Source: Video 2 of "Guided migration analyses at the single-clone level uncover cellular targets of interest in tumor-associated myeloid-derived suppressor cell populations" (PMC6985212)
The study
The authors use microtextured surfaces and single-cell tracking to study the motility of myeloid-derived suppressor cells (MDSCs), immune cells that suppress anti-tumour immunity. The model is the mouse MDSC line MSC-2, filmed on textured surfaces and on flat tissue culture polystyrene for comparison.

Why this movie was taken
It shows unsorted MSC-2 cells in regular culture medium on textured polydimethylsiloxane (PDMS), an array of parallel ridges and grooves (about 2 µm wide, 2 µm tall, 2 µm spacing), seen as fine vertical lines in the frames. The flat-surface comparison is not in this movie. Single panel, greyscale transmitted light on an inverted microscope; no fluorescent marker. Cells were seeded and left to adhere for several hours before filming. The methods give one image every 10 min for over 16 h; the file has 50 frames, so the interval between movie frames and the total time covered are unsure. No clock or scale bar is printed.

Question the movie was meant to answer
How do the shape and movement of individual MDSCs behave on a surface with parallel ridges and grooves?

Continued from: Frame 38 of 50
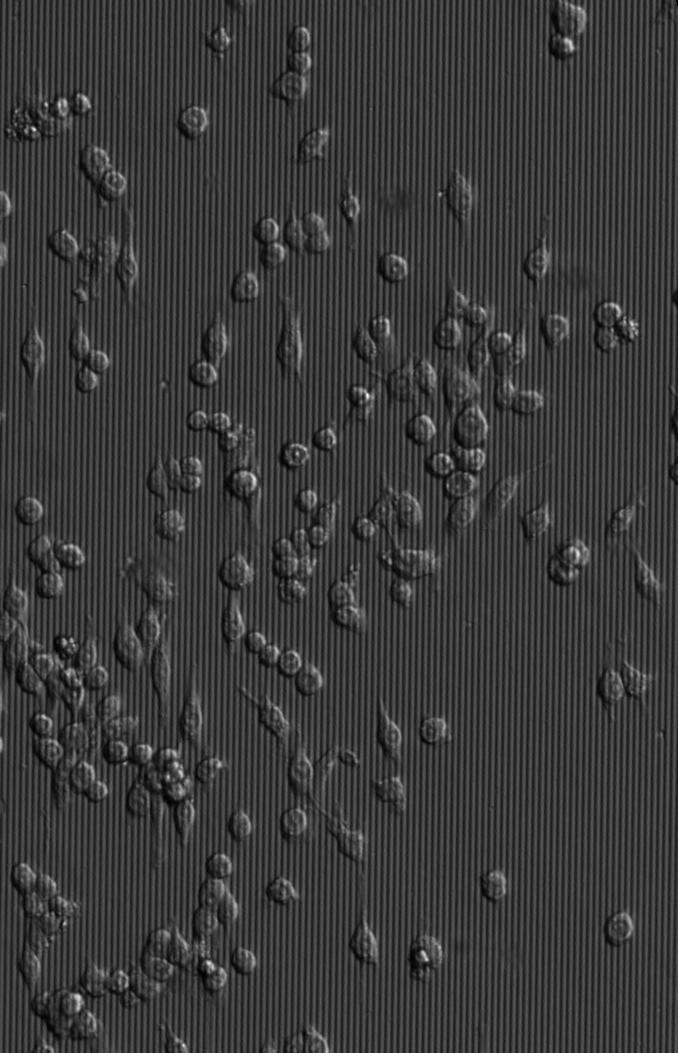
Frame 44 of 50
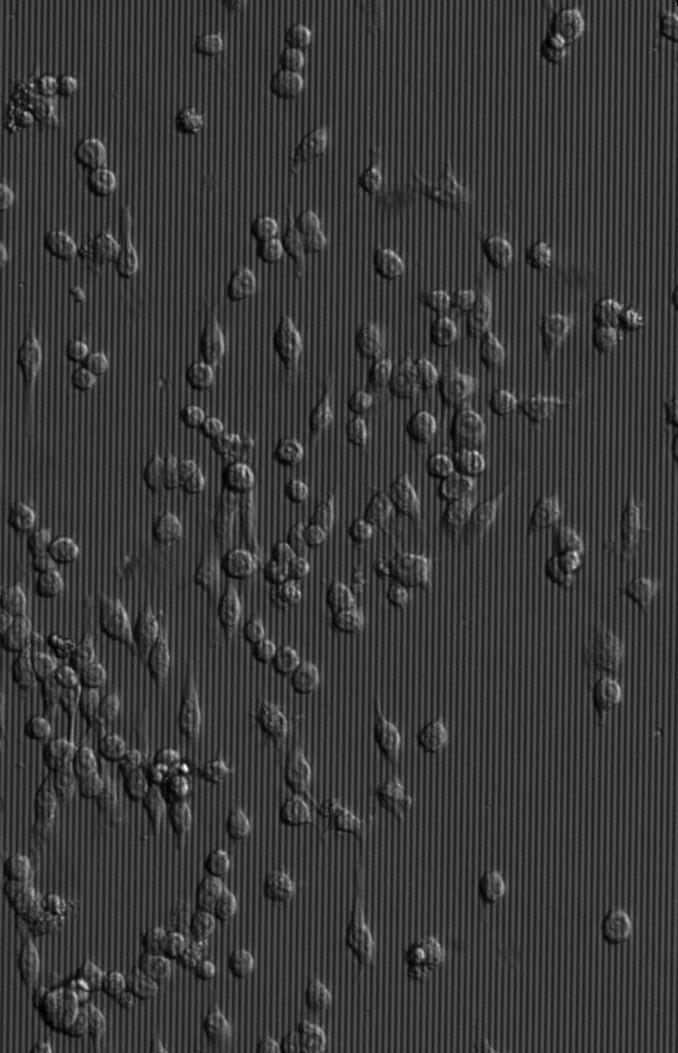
The MSC-2 cells still use ridges as routes, but guidance neither holds every cell nor lasts. The cell on the right-hand cluster's flank climbs steadily along the ridges, about 60 µm, to an upper spindle. That spindle then abruptly turns coarse and shrinks, while the climber rounds beside it; whether contact contributed is unknown. The round cell that set off near the top squeezes past a second neighbour and comes to rest against the cells at that cluster's upper left, having covered about 200 µm since the first frame while mostly round. A cell also leaves the lower-central group and slides several body lengths along the ridges, ending compact.

Crossing works by another route: a cell left of the central clump stays put, flattens broadly, then quickly shifts across the ridges to the clump and narrows along them, probably as new adhesions hold and old ones release. The oblique spindle slides slightly across the ridges to lie against the right-hand cluster's lowest cell.

A smooth round cell at upper left also turns coarse and shrinks. Like the far-right coarse cell, it has not recovered, which favours death over transient blebbing.

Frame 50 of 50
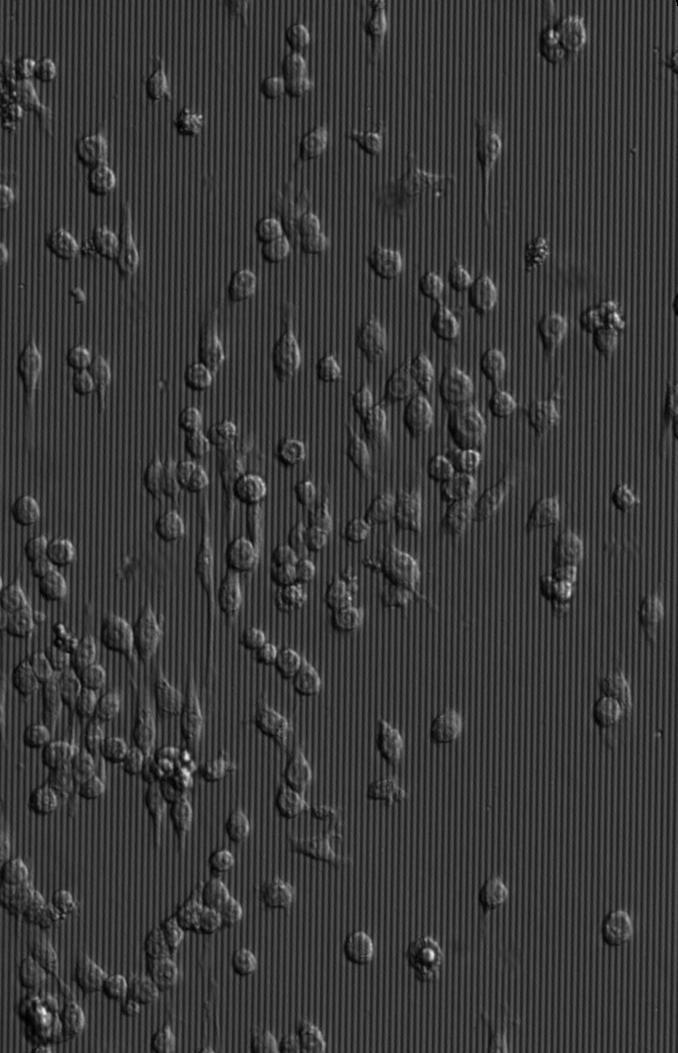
The MSC-2 cells end the movie still switching between crawling and compact states, with guidance steering individual runs rather than aligning the whole population. Above the right-hand cluster, the climber starts as a round cell, moves about 65 µm along the ridges and stretches into a spindle with a long tail behind it. The broad body leads, probably with slow rear release. It is most likely the cell that began at lower right, having travelled about 480 µm along the ridges in all.

The strongest alignment comes from the cell that had just crossed to the central clump: within a few intervals it pulls out thin processes both ways along the ridges, about 130 µm tip to tip, while its body barely moves. Extreme elongation is therefore not migration. A far-right spindle climbs but rounds up as it goes, and the long-tailed teardrop near the bottom rounds almost in place, mostly in the last two intervals, suggesting rapid contractile retraction.

Crossing remains possible: a compact cell near the top steps sideways over several ridges before re-forming an aligned spindle. A lower-central cell briefly aligns, then spreads obliquely.

A round cell in the top chain is replaced by two, probably by division. The far-right trio looks coarser, consistent with continuing death.

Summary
MSC-2 cells crawl in bouts, probably by coupling actin-driven protrusion to adhesion and contractile rear release, while the ridges bias the axis of each bout. At frame 1 the population was already mixed: aligned spindles, round cells, multipolar cells and clumps. Frames 1–5 showed individual cells switching shape reversibly. One cell glided about 75 µm along the ridges by frame 10, rested aligned, then ran back by frame 22. A lower-right cell repeatedly crossed the ridges and realigned, reached the right-hand cluster by frame 27 and most likely climbed on past it, about 480 µm in all. A round cell crept about 200 µm along the ridges between frames 1 and 44. Near the end, one nearly stationary cell stretched to about 130 µm along them. Several divisions and deaths are probable. Alignment showed no steady rise. At 10 min per frame the movie would span about 8 h, but the methods state over 16 h, so clock times are uncertain; distances take one ridge repeat as 4 µm.

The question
Individual cells alternate between ridge-aligned spindles and round or irregular forms. When they travel far, they usually follow the ridges, in either direction, with pauses and reversals: about three-quarters of linked steps longer than 8 µm lie within 30° of the axis. Guidance is a bias, not confinement, because cells cross ridges and later realign. Shape and travel are only loosely linked: aligned cells can stay put and round cells can move. Among elongated outlines, 62% lie within 20° of the ridges and 3% within 20° of the perpendicular; in the paper's ridge-free movie the figures are 42% and 22%, and many cells are star-shaped. This supports guidance, but outlines include touching pairs, each movie is a single field, and the time base is uncertain, so speed and persistence cannot be given.

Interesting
First, round cells can crawl far. The cell released near the top keeps a flat sheet ahead of a round body and passes two neighbours (frames 1–44). This could be a fan-shaped mode, like the keratocyte-like mode into which Dictyostelium can switch (PMC9563996). I am sure of the movement, less sure of the mechanism. Faster imaging with labelled actin and adhesions, plus myosin or ROCK inhibition, would test it.

Second, several ridge crossings involve neighbours: the tethered cell (frames 1–11) and the oblique bridge (frames 27–35). Contact may supply an anchor that outcompetes topography. Confidence is moderate to low, because the isolated lower-right cell also crosses. Comparing crossing rates at sparse and dense seeding, or after blocking cell–cell adhesion, would test it.

Third, an oblique chain of four cells below the central cluster stays round, nearly stationary and together to frame 50. Two are probable daughters of one division (frames 6–8); the others were already there, one a spindle that rounded up. Neighbour contact, rather than recent division alone, may therefore suppress motility. Persistence is clear, cause uncertain. Lineage tracking with a cell-cycle reporter, or gentle separation of the cells, would distinguish these.

